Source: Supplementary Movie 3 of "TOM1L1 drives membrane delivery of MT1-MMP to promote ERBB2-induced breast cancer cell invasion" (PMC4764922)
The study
The authors ask what the trafficking adaptor protein TOM1L1 does in cells transformed by the oncogene ERBB2 (HER2/neu), including whether it affects the membrane-bound matrix-degrading protease MT1-MMP.

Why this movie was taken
To look at exocytosis of MT1-MMP in living 3T3-neu cells (mouse NIH-3T3 fibroblasts transformed with oncogenic ERBB2). Left panel: cells infected with empty control virus (mock). Right panel: cells infected with virus that makes them overexpress TOM1L1. Both were transfected with MT1-MMP tagged with pHluorin, a pH-sensitive fluorescent protein that becomes brighter on exocytosis, when exposed to the extracellular pH. The label is written in green but the signal is shown in grey. Cells sat on gelatin-coated glass for 3 h and were imaged by TIRF (100x/1.45 objective), which mainly shows the zone next to the glass. Images every 100 ms for about 40 s; the printed clock runs from 00:00 to 39:54, apparently seconds and hundredths. Scale bar 10 µm.

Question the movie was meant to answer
How does the MT1-MMP-pHluorin signal near the glass behave over time, and does it differ between mock and TOM1L1-overexpressing cells?

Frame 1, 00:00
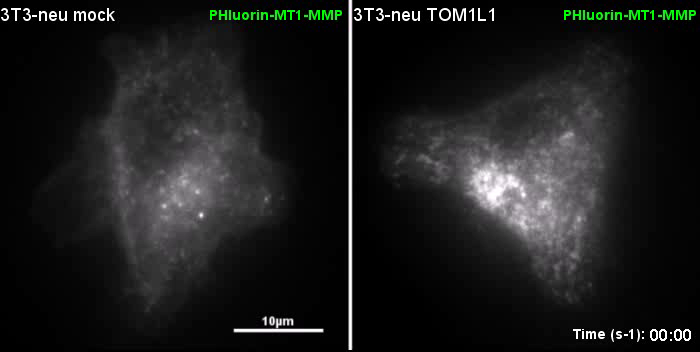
MT1-MMP is a transmembrane protease whose catalytic domain faces the vesicle lumen during transport and the matrix once it reaches the surface, so a cell can control gelatin digestion by controlling delivery. In other invasive cells, surface MT1-MMP is internalised within minutes and partly recycled from late endosomes, often to invadopodia. TOM1L1 belongs to a family of endosomal adaptors that bind ubiquitin and clathrin, so excess TOM1L1 could plausibly shift that balance. The pHluorin tag is dim in acidic endosomes and brightens when fusion exposes it to neutral medium. A fusion event should therefore appear as a sudden flash that spreads or persists as a spot.

At the start, both spread cells already carry MT1-MMP at or near their ventral membrane. The mock cell has a faint, diffuse pool with a few sharp puncta, mostly under its centre. The TOM1L1 cell has denser, mottled signal across its base, concentrated in a bright patch beside one edge and extending into its protrusion. That patch may be clustered surface protease, but a near-neutral internal compartment close to the glass could also contribute. One still shows where the protease is, not how fast it arrives, and transfection level alone could explain the brightness difference between two single cells.

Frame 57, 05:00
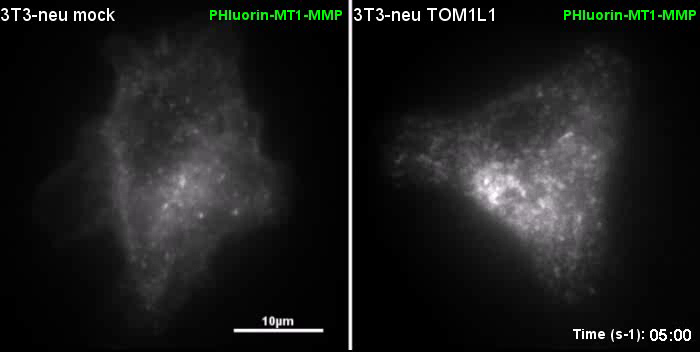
The TOM1L1 cell delivers MT1-MMP in discrete packets, at least as far as pHluorin can show. A compact spot lights up at its right-hand margin, away from the bright patch, reaching full brightness between 03:36 and 03:42; it falls to half within the next 0.6 s and fades out shortly after 05:00 without moving. A fainter one at the upper tip appears within a frame at 02:12 and is nearly gone by 03:00. An instant rise with a slower fade in place fits a vesicle fusing, its lumen neutralising and the protease then diffusing away in the membrane, but a near-neutral carrier dropping onto the glass could look similar.

The mock cell does the same more dimly: one spot flashes low in its body at 01:12, and the punctum to the right of its central cluster has been lit since 04:24. These few candidates cannot establish a difference in rate.

The large patch keeps its hooked outline while losing about a tenth of its signal. Freely diffusing surface protease should blur over five seconds, so this pool is probably clustered, anchored or held in an internal compartment. Bleaching alone is a poor account of the dimming: the mock cell's centre loses only about 3%, while the TOM1L1 cell's right side and the empty glass beyond it brighten as its left protrusion dims. The evanescent light is probably sliding across this cell.

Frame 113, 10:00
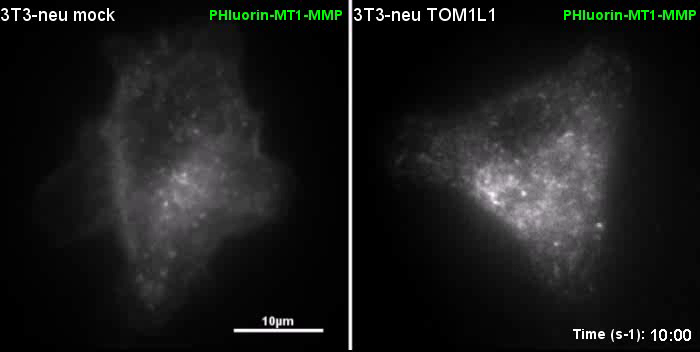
The TOM1L1 cell reuses a delivery site. At 09:30 a compact pHluorin spot lights up at the right-hand margin within 0.2 µm of the one that flashed near 03:42; it rises in about 0.1 s and has halved by 10:00. Two flashes six seconds apart at one place suggest a local docking or fusion site rather than random contact with the glass, though two events could coincide by chance. Another spot flares inside the cell body at 06:12 and fades over about 0.7 s, and one brightens at the inner tip of the hooked patch toward 10:00.

A dimmer spot lower in the cell body emerges between 08:18 and 09:00 and stays in place through 10:00. Lasting more than a second without spreading, it could be protease retained after fusion, perhaps in a clathrin-coated or adhesive domain, or a docked near-neutral vesicle.

The mock cell's punctum from 05:00 halves in about half a second and fades out over the next second, and puncta recur near its centre around 06:48 and 08:54, so delivery is unlikely to be exclusive to the TOM1L1 cell.

The hooked patch loses contrast against neighbouring basal signal. Part of this is probably the light shifting rightward, since the right side of the cell still brightens, but protease may also be dispersing or being internalised.

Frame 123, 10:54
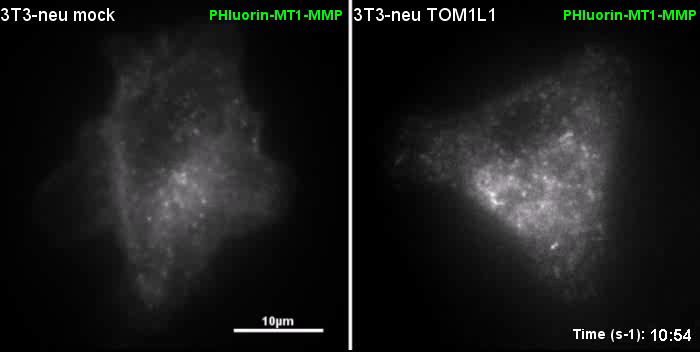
The TOM1L1 cell now shows two different fates for MT1-MMP-bearing spots. The right-margin spot, already dimming at 10:00, loses its sharp core over the next half second, and a faint patch more than 1 µm across is left in its place at 10:30. A core that fades into a wider glow is what protease spreading into the plasma membrane should look like, so this is a good fusion candidate; a carrier simply lifting off the glass would be less likely to leave such a patch.

The lower-body spot instead becomes an oblique streak. At 10:42 signal appears beside it, on the side toward the margin, and by 10:48 the pair forms a streak up to about 1 µm long, at its brightest, which is already weakening at 10:54. This suggests a short tubular endosomal carrier reaching the membrane, its whole length lighting as the lumen neutralises, or a second vesicle flaring next to a tethered one. Either reading leaves the original spot where it was, so it need not have been a different structure from the one that sat there before.

The spot at the patch's inner tip dims but stays put, which suggests a more stable pool. The mock cell shows only small puncta flickering, including at its right margin, so a period of less than a second cannot rank delivery rates.

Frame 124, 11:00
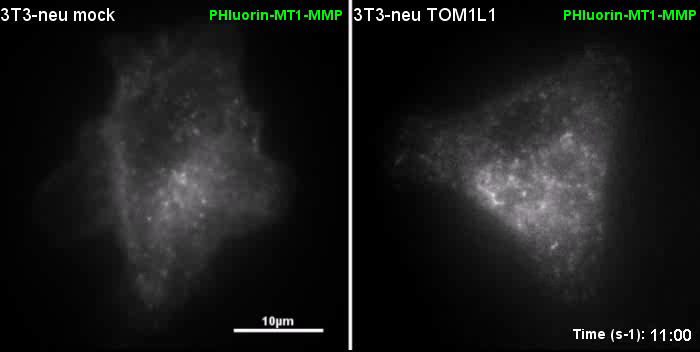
The tubular MT1-MMP carrier low in the TOM1L1 cell has not moved on: its streak keeps its place, length and slant while dropping by about a third from 10:54, having already dimmed before that. The carrier was therefore probably held near the membrane over this step rather than gliding along a track. Partial emptying after fusion could dim it, but so could a slight lift within the evanescent field. The missing halo does not exclude fusion, because membrane protein would probably spread only a few tenths of a micrometre in one frame. The rest of the TOM1L1 cell also dims by roughly 5 to 8% in this frame while the mock cell does not, so a small part of the streak's loss is probably optical; the remainder is its own.

The hooked patch keeps its outline and the mock cell shows no clear new spot, so neither cell adds a convincing delivery event.

The clock advances in steps of 6 and rolls over after 54, so its last digits are sixtieths of a second and this step is 100 ms.

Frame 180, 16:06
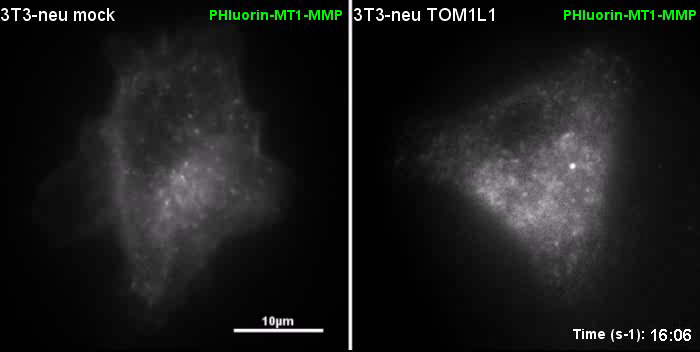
The TOM1L1 cell gives its strongest candidates for MT1-MMP exocytosis so far. At its upper tip a spot appears at 12:42, stays at full brightness for almost a second and then fades in place, still visible at 14:18. At its right margin a second, equally bright spot appears in a single frame at 13:36, holds for half a second and collapses by 14:24, leaving a faint patch over 1 µm wide. An instant rise without travel suggests a docked vesicle whose lumen neutralises as a fusion pore opens. The patch fits protease then dispersing; the tip spot fades with no such patch, so it may have kept its cargo, re-acidified or lifted away.

A third spot behaves differently. It appears in the cell body at 14:30, then creeps about 1.6 µm toward the right margin while brightening through 16:06. Movement makes it a carrier that has come close to the glass rather than a fused vesicle.

The lower-body streak has contracted by 11:48 to a compact spot that persists dimly at 16:06, supporting a tethered carrier or retained protease. The hooked patch breaks up into mottled signal, as if less firmly anchored, though the drifting illumination contributes.

The mock cell also flashes, weakly toward its right side around 11:36–11:48 and more strongly above its central cluster at 14:12.

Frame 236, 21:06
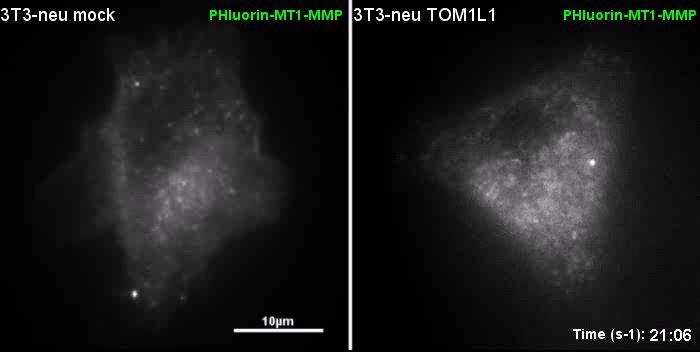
The TOM1L1 cell's bright MT1-MMP carrier keeps travelling: from 16:06 to 21:06 it covers 2.3 µm in a nearly straight line toward the right margin, at a steady 0.45 µm/s, while staying compact and bright. Such directed motion suggests a vesicle hauled along a microtubule, probably by a kinesin; MT1-MMP vesicles at the periphery of macrophages move at a similar 0.35 µm/s (PMC10494930). It must be bright before any fusion, so its lumen is probably near neutral, and a pHluorin spot alone does not prove exocytosis.

The same cell adds better fusion candidates. Low in its body, beside the dim tethered spot, an arched tubule lights at 17:00, brightens along its length by 17:06, rounds up and fades by 17:54; an elongated flare appeared at this place near 10:48, so the site may be used repeatedly. Next to it a dim spot flares at 17:24 and has halved by 18:00, leaving a remnant, as a tethered vesicle opening would. A third spot flashes near the dark, probably nuclear zone at 18:12 and fades within about 0.6 s into a faint wider glow. Axial movement remains possible for each.

The mock cell shows two sharp puncta, one near its lower tip from 20:48 and one at its upper-left margin from 21:00. The lower rivals the TOM1L1 carrier, so mock flashes are not consistently weaker.

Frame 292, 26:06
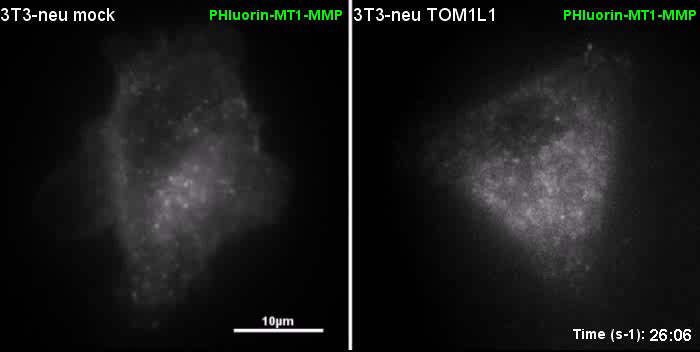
The TOM1L1 cell's MT1-MMP carrier reaches the right margin and stops. It covers about another 1 µm by 22:48, then holds its position while dimming progressively, until it is no longer distinct at 26:06. Handover from a microtubule motor to a cortical tether would explain the halt. The fade could be protease slowly spreading into the membrane after fusion, and a lumen already near neutral would give no flash at opening. Re-acidification, bleaching or slow withdrawal from the glass remain possible, so arrival at the surface is shown better than exocytosis.

The mock cell's lower-tip punctum, which appeared abruptly at 20:48, also fades in place over about four seconds, while its upper-left one is lost by 22:48. The lower-tip punctum's sudden onset without visible travel makes it at least as good a fusion candidate as the TOM1L1 carrier.

The TOM1L1 cell makes no other strong flash for three seconds, then three brief ones: near its upper edge at 24:30, for about one frame, and within its body at 25:24 and 25:48, the last fading over about half a second. At 26:06 a weaker spot lights at its upper tip, nearly 3 µm or more from the earlier flashes there, so it hints at delivery to that protrusion rather than to one fixed site.

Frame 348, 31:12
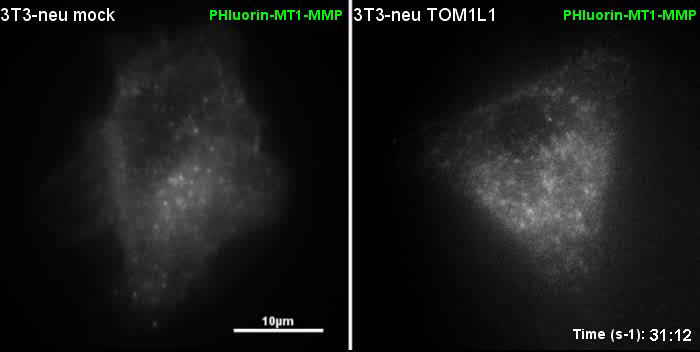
The TOM1L1 cell gives one of its cleanest candidates for MT1-MMP exocytosis. At its right margin, just outside the mottled basal pool, a compact spot appears at 26:30, stays at full brightness to about 27:18, then shrinks in place. By 28:12 its sharp core has been replaced by a faint patch more than 1 µm across, which is gone by 28:42. A vesicle opening to neutral medium and then losing protease by diffusion in the membrane would give this instant rise, delay and final spread; the delay suggests that release into the membrane was slow at first. Unlike the earlier carrier, it shows no travel. A brief approach to the glass remains possible but would not obviously leave a patch.

The upper-tip spot is short-lived, fading by 27:00, and another spot flashes for a few frames low on the right side at 28:30.

Beside the dark, probably nuclear zone, a small spot shifts by about 1 µm between 28:42 and 29:30, dimming on the way, then stays put through 31:12: either one carrier hopped and tethered, or a second replaced it.

The mock cell shows weaker flashes at its lower tip at 26:24 and near its upper edge at 26:54 and 29:06. This interval favours the TOM1L1 cell in brightness, but one strong flash does not establish a rate difference.

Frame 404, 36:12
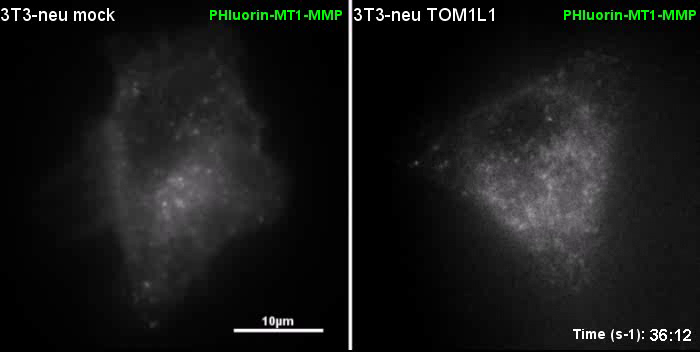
The TOM1L1 cell produces a burst of MT1-MMP exocytosis candidates at separate sites. At 31:30 one spot flashes at its lower tip and a smaller one near its upper right margin; at 31:42 another lights low in the cell body, and at 32:42 a fourth, to its lower left. The tip spot loses its core within a second and leaves a faint wide patch at 32:18, as expected of protease spreading in the membrane. The body spot, which flares where a dim spot already sat, dims in place over about two seconds, and so does the fourth, the latter with no clear patch, so protease there may be retained or withdrawn. Fixed positions and distances of several micrometres make one travelling carrier unlikely. Axial approach remains possible.

The left protrusion also receives packets: spots flash there abruptly at 35:36 and 36:00, each falling to a remnant within half a second. Its membrane therefore still lies close to the glass, although its basal signal is now faint. The spot beside the dark zone stays put throughout, supporting tethering.

The mock cell flashes centrally at 33:24 and fades over more than a second, and dim puncta show near its margins and lower tip at 36:12. The brightest TOM1L1 flashes exceed these, but vesicle load or expression could explain that.

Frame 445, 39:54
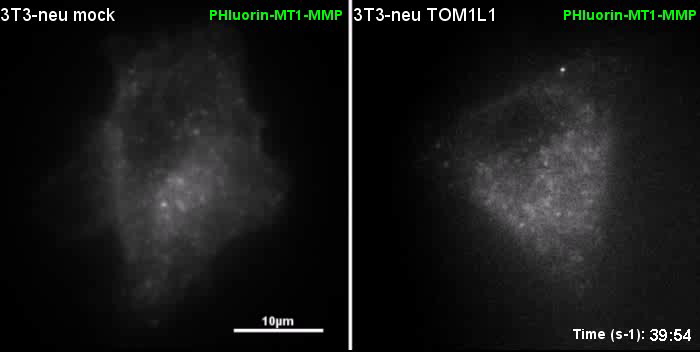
The TOM1L1 cell keeps producing brief MT1-MMP flashes near its periphery to the end. A compact spot at its right margin appears at 37:24 and is gone within about 0.3 s. At 39:54 a brighter one stands at the upper edge, unseen one frame earlier. Both fit vesicle lumens neutralising on fusion, but the movie ends before the second shows whether its protease spreads, so approach to the glass remains possible.

The tethered spot beside the dark zone drops sharply between 37:24 and 37:48 without travelling and survives only as a faint remnant, by release, re-acidification or withdrawal. The left protrusion's flashes fade away, as single deliveries would.

The mock cell keeps its central puncta while its lower-tip spots fade, with no comparable flash. Over the whole movie, about 25 abrupt flashes in the TOM1L1 cell compare with five or six in the mock cell at the same displayed brightness. This is consistent with enhanced MT1-MMP exocytosis, but the gap narrows if the fainter mock cell is judged by a lower threshold, and one pair of cells cannot separate fusion rate from vesicle load or expression.

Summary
MT1-MMP reaches the matrix when carriers fuse with the plasma membrane, and fusion should brighten pHluorin as the acidic lumen neutralises. Both cells keep a basal MT1-MMP pool throughout and add brief spots that appear within a frame or two and fade in place over a fraction of a second to several seconds. The TOM1L1 cell does this from the start, at its right margin at 03:42 and again within 0.2 µm at 09:30, then notably at its upper tip at 12:42, right margin at 13:36 and 26:30, several sites at 31:30–32:42, left protrusion at 35:36–36:00 and upper edge at 39:54. The mock cell flashes too, most strongly at 20:48.

The spots have different fates. Several lose their sharp core and leave a faint patch more than 1 µm wide (09:30, 13:36, 26:30, 31:30), as protease spreading in the membrane would; others, including those at 12:42 and 32:42, fade without one. Tubules flare low in the TOM1L1 cell at 10:48 and 17:06. One bright carrier appears at 14:30, travels to the right margin by 22:48 at about 0.45 µm/s, and fades there.

The TOM1L1 cell's hooked patch becomes mottled by 16:06 and its left protrusion loses most of its basal signal, but the illumination appears to slide rightward across this panel, so these losses cannot be read simply as protease leaving.

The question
Near the glass, both cells combine a diffuse or mottled MT1-MMP pool with transient spots that suggest repeated delivery. At the same displayed brightness the TOM1L1 cell gives about 25 abrupt flashes in 40 s against five or six in the mock cell, spread through the movie, and its brightest ones are more numerous. With a lower threshold the ratio falls to between two and three, though the TOM1L1 cell's mottled pool makes weak events harder to score.

This is consistent with enhanced exocytosis under TOM1L1, but not proof. The carrier that travelled from 14:30 was as conspicuous as many flashes, so brightness alone does not identify fusion. One cell per condition, without expression matching or a known common display scale, cannot separate fusion rate from vesicle load.

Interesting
First, a bright carrier moves between 14:30 and 22:48, so some MT1-MMP may travel in compartments already near neutral. I am confident of the movement, much less of the pH. A ratiometric MT1-MMP reporter carrying pHluorin and a pH-insensitive tag, with brief acid and ammonium washes, would separate lumen pH, surface exposure and depth.

Second, flashes differ in whether a spreading patch follows. Protease may be freed into the membrane at some sites and held at others; in invadopodia of another cancer cell line, lateral diffusion of MT1-MMP was negligible (PMC3325185). My confidence is moderate, because the patches are faint. Fitting diffusion to many events in uncompressed data, with invadopodia and clathrin markers, would test it.

Third, one margin site flashed twice and one low site gave two tubule flares, hinting at preferred delivery sites. My confidence is low, because few sites repeat and the dim periphery makes flashes easier to see. Mapping many events against adhesion, invadopodia, microtubule-end and exocyst markers, compared with randomised positions, would test it.

